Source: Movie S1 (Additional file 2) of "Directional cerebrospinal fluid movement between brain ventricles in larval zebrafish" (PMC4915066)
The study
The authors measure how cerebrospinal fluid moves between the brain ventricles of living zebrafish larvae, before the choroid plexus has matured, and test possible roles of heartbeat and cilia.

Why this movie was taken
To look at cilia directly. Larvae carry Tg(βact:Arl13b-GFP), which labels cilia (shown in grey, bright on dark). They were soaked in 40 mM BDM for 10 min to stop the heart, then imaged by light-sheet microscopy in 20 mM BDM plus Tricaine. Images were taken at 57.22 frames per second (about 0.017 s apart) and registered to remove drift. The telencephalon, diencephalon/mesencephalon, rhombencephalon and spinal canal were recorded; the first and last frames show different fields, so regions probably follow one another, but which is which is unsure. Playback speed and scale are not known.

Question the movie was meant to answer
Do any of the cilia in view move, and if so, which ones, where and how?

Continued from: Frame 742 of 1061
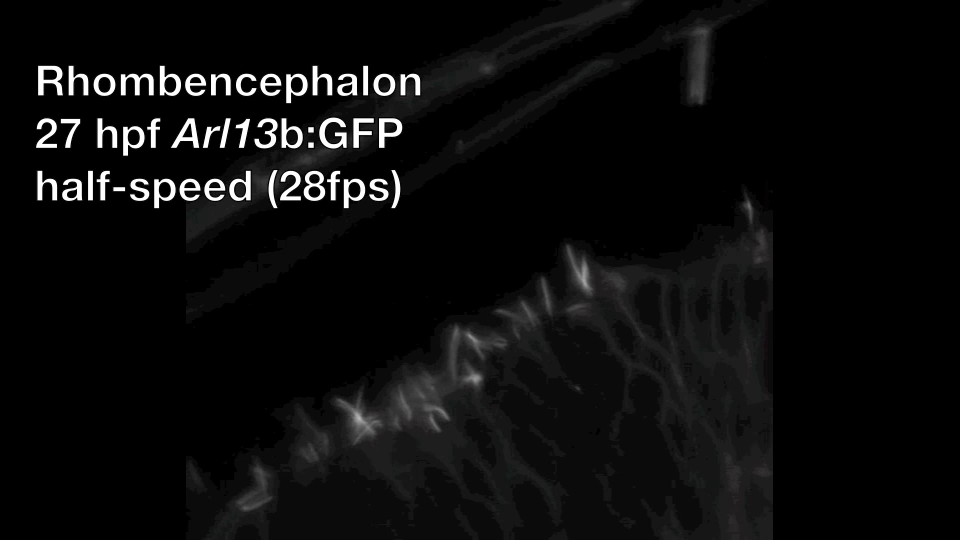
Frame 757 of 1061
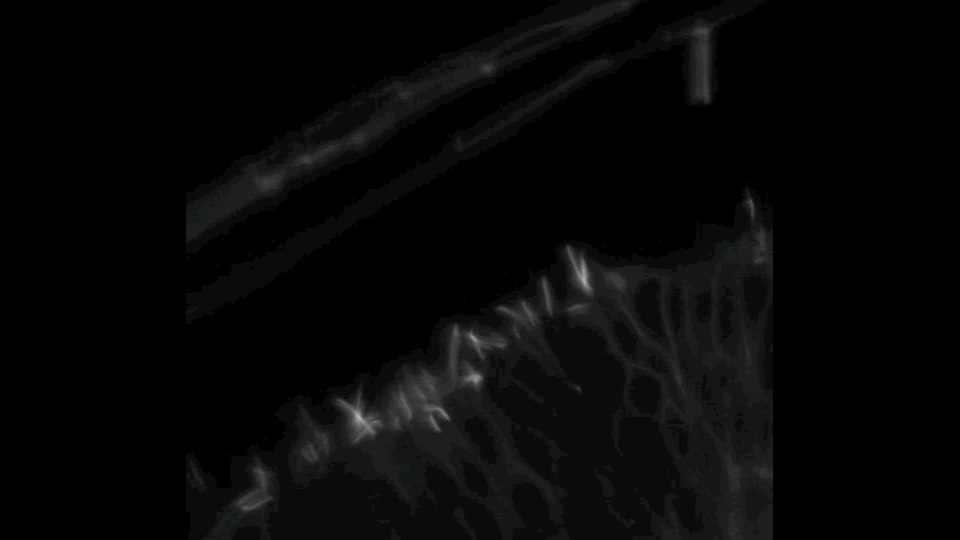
The projection on the inner sheet keeps pivoting the same way in the rhombencephalic ventricle over these fifteen frames, about 0.26 s of real time. Its free end moves on by roughly three degrees while its attached end shifts much less, so the slow tilt begun earlier continues at about ten degrees per second. It makes no rapid swing back, which fits passive reorientation, though fast beating averaged within each exposure remains possible. On the neuroepithelium, the tall V, the rods and the crossing strands keep their bases and arrangement, with only small changes in sharpness.

The fading label uncovers more of the two layers across the lumen. The outer one, probably skin, carries several compact Arl13b-GFP spots that could be short cilia or local membrane signal. The inner one, the probable ventricle roof, bears no obvious cilia along its uncovered stretch. In this plane, then, most cilia facing the hindbrain CSF belong to the neuroepithelium, and the projection is an exception on a sparsely ciliated roof.

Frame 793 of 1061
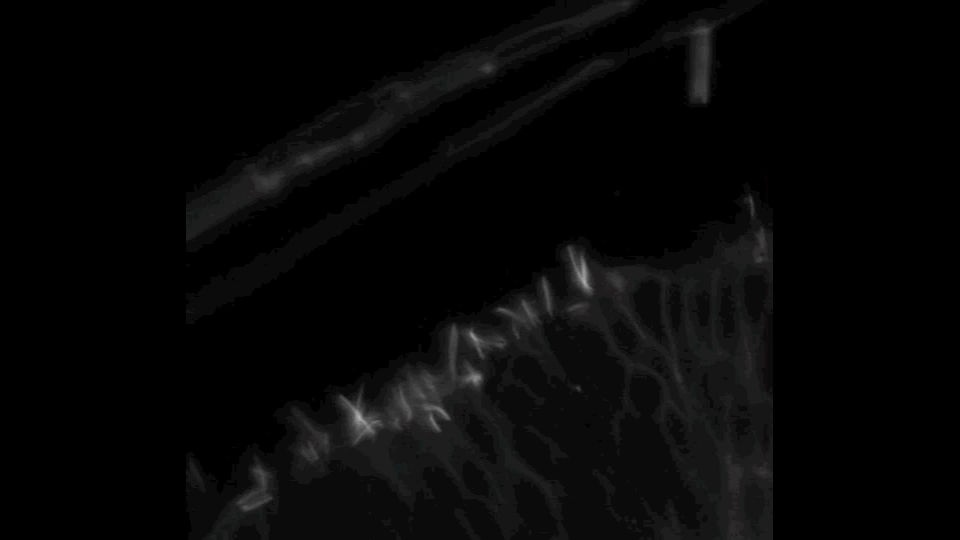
The rhombencephalic cilia largely hold their posture for about 0.6 s, and none makes a stroke that can be followed. The projection on the inner sheet ends at nearly the same angle and width, so its earlier slow pivot has paused rather than continuing or swinging back. That fits passive reorientation in quiet CSF better than a slow rhythmic beat. Its signal shifts slightly between edges, which fast beating blurred within each exposure or small movements through the light sheet could both produce. On the neuroepithelium, the tall V keeps its base and longer arm while the shorter arm varies faintly, and the rods and crossing strands nearby stay put.

A very faint speck becomes visible in the lumen above the neuroepithelium and shifts only a short way over the last 0.3 s. If it is a particle suspended in CSF, it suggests no strong local current there, but one speck near the noise level cannot measure flow.

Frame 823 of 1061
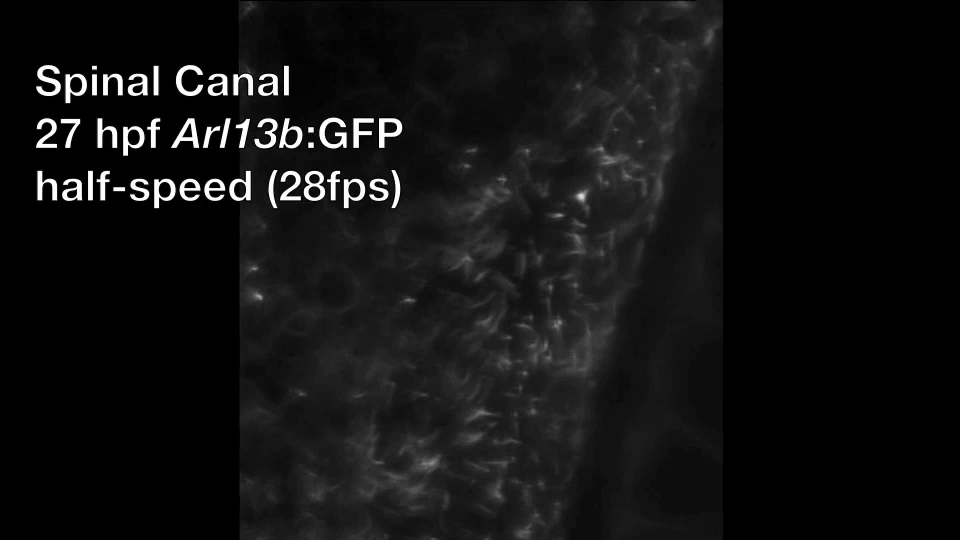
Cilia are beating along the edge of the spinal tissue, which comes into view as the movie moves to the spinal canal at 27 hpf. Over the roughly 0.4 s seen here, a long, thin strand stays joined to one point on the edge while its length changes between successive frames from a bowed or stepped curve to a straight line and back. Just above, another strand arches and flattens, and farther along the edge others blur and reshape. The bright spot and short curved cilia a few micrometres-scale steps deeper hold their places, so tissue movement is not the cause. With the heart reportedly stopped, rapid, repeated bending about a fixed end is best explained by dynein.

The rest of the tissue is packed with short Arl13b-positive rods, arcs and spots that do not move with it, so most of them are probably immotile. Beyond a dark gap, large rounded outlines are probably notochord cells, which would make this the ventral side of the cord. In other work at 30 hpf, motile cilia are most numerous along the ventral wall of the central canal and beat at a median of 38 Hz (PMC6989091).

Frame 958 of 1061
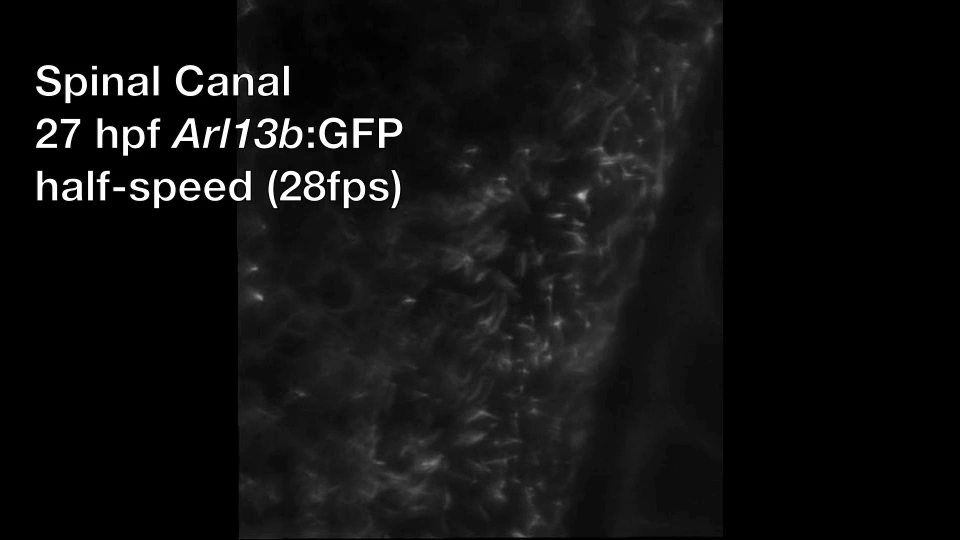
The cilia at the edge of the spinal tissue keep beating for about 2.4 s, while their short neighbours stay still. The long strand, joined to the same point on the edge, passes repeatedly through a slanted line, an arch and a stepped curve. Above it, another strand rises into an arch and flattens again, and a similar arch returns about every 0.14 s in the frames compared. Since successive frames catch very different shapes, the true beat may be several times faster, and the direction of the stroke cannot be read. Farther along the edge, more strands fade, reappear and reshape, so motile cilia line a stretch of the edge rather than a single site.

The bright spot, the short bar beside it and the rods deeper in the tissue persist with only slow changes in position and sharpness. Tissue shifting through the light sheet would alter these too, so it does not explain the motion at the edge. These crisp cilia are probably immotile, although end-on or very small strokes could be missed. Neighbouring strands show no obvious shared wave, and nothing here traces CSF flow.

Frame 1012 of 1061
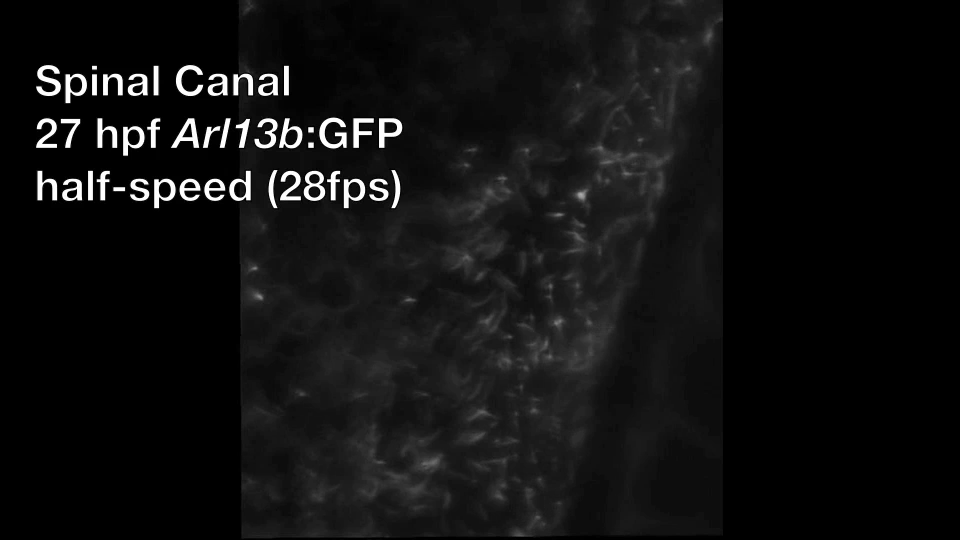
The long cilium at the edge of the spinal tissue goes on bending. Over about 0.9 s, it stays joined to the same point on the edge while its length switches between a nearly straight slanted line, a stepped S and a low arch, then returns to similar shapes. Curvature that changes and recurs about a fixed end is what dynein-driven bending produces, sampled at different phases. A second strand joins or crosses it in some frames, so two cilia probably beat side by side.

Strands just above, along the edge, also double, arch and flatten on their own schedule. The bright spot and short bars close by hold their shape and place, so movement of the tissue is not responsible. A thin, flexing membrane would be the main alternative, but nothing obvious would drive it this fast with the heart stopped except beating cilia next to it.

The crisp short cilia deeper in the band still look immotile, so motile and still cilia coexist here. Beat rate and direction cannot be read, and neither a shared wave nor CSF flow is visible.

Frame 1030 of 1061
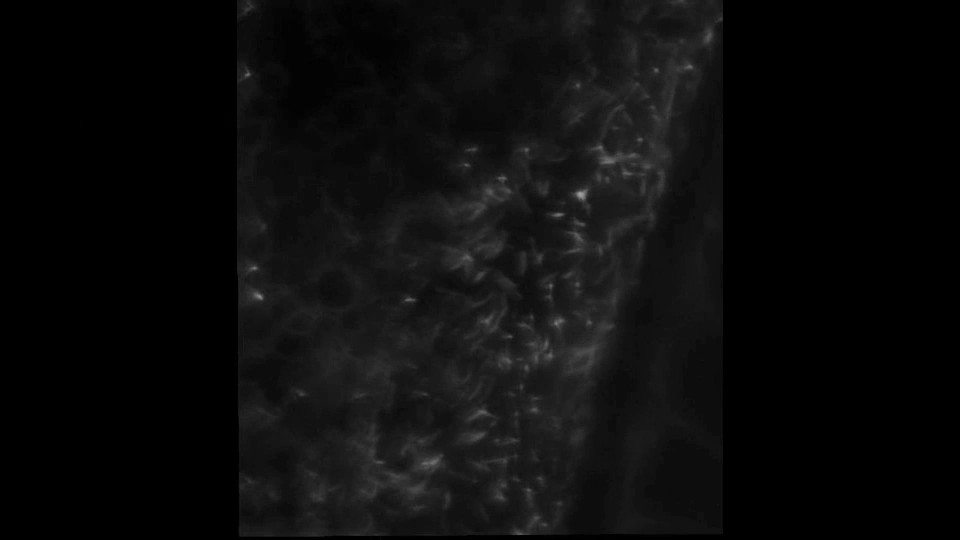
The long cilium at the edge of the spinal tissue keeps changing shape over about 0.3 s, as dynein-driven bending would produce. It stays joined to the edge while its length goes from a gently sloping line to a stepped S, a form it also took earlier. Just above it, a nearly continuous strand breaks into two short, roughly parallel rows, as would happen if neighbouring cilia moved separately. The bright spot and short bars close by hold their shape and place, so tissue movement is not the cause. These shapes do not give a beat rate or stroke direction.

The fading label uncovers tissue away from the ciliated band, where rounded outlines, probably cell membranes carrying some Arl13b-GFP, enclose dark cell interiors and only a few compact cilia appear. Cilia are therefore concentrated in the band, probably around the canal, and the beating ones line its outer edge, where they could act on CSF. No flow or shared wave is visible.

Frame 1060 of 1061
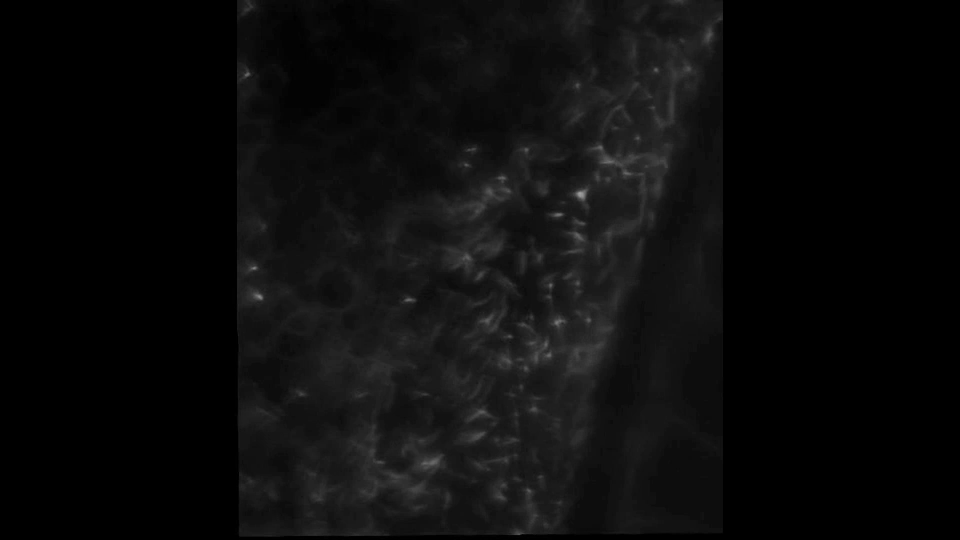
The cilia at the edge of the spinal tissue keep beating for about another 0.5 s, with no sign of slowing. The long strand goes from a sloping line to a low arch, a stepped S, a nearly straight slant and finally an arch again, changing form between successive frames, while the bright spot and short bars beside it stay put. Rapid, recurring shapes fit dynein-driven bending sampled at different phases, but they give no beat rate or direction.

At the close, this strand joins lines along the edge and above it to outline a dark, roughly cell-sized space. That outline comes and goes as the strands bend, so it probably arises from cilia lying around the space rather than from a fixed cell border, although a border pushed by neighbouring cilia cannot be wholly excluded.

The crisp short cilia deeper in the band still look immotile. The spinal tissue therefore combines many still cilia with a strip of beating ones, without a visible shared wave or measurable CSF flow.

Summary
In the 27 hpf zebrafish, cells lining the CSF spaces extend Arl13b-GFP-positive cilia. In other work, dynein bends motile cilia to move fluid, while primary cilia mainly sense. With the heart reportedly stopped, repeated bending points to the cilia's own motors. The clip shows four regions in turn, each for about 4.6 s of real time if every recorded frame is shown.

In the telencephalon (to about frame 264), V-, loop- and bow-shaped cilia kept steady outlines from frame to frame, and one short rod rocked slowly. In the diencephalon/mesencephalon (to about frame 530), most cilia held still, and one rod tilted by about six degrees over 2.4 s and stayed there. In the rhombencephalon (to about frame 796), a broad projection on the probable roof pivoted slowly by about ten degrees and then paused, one arm of a V closed and reopened, and most rods stayed put. In the spinal tissue, a strip of strands along one edge, probably ventral, bent rapidly from the first frames to the last beside still, short cilia. No shared wave or CSF flow was visible.

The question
Yes, some cilia move, and the clear cases are in the spinal canal. Long cilia along the edge of the spinal tissue (frames 797–1061) bend about fixed ends, changing shape between successive frames and returning to similar forms, while spots and rods next to them hold still. The brain ventricles show no comparable beating in these planes. The telencephalic V, loop and bowed cilium stay steady. The telencephalic and diencephalic/mesencephalic rods and the rhombencephalic projection (mainly frames 629–761) change angle over tenths of a second to seconds, probably passively. In the companion 51 hpf movie, recorded at the same playback speed, some telencephalic and diencephalic cilia do change shape between successive frames, so such beating would have been seen had it been common here. Beat rate and stroke direction are unreadable. Beating averaged within an exposure, end-on cilia and unseen planes remain possible, so stillness is not proven for every cilium.

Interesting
1. At 27 hpf, clear beating is confined to the spinal canal, while cilia in the brain ventricles look still. Motility may switch on in the cord first, or motile brain cilia may lie outside these planes. Fairly sure for the fields shown. Image whole ventricle walls at several hundred frames per second at successive ages, then stain the same cells for axonemal dynein or a foxj1a reporter.

2. The probable hindbrain roof bears a broad, parallel-sided projection, with no other obvious cilia along the stretch in view. It could be a bundle from a multiciliated cell, or several neighbouring cilia. Its slow pivot is clear, its identity uncertain. Label basal bodies and membranes, or use correlative electron microscopy.

3. Within the spinal tissue, beating cilia form a strip along one edge, whereas the many short cilia deeper in look still. In other work at 30 hpf, motile cilia crowd the ventral wall of the central canal and drive CSF flow (PMC6989091), which would fit. The split is clear, the anatomy less so. Combine a membrane marker and floor-plate label with fast imaging, and repeat the recording in dynein-assembly mutants.

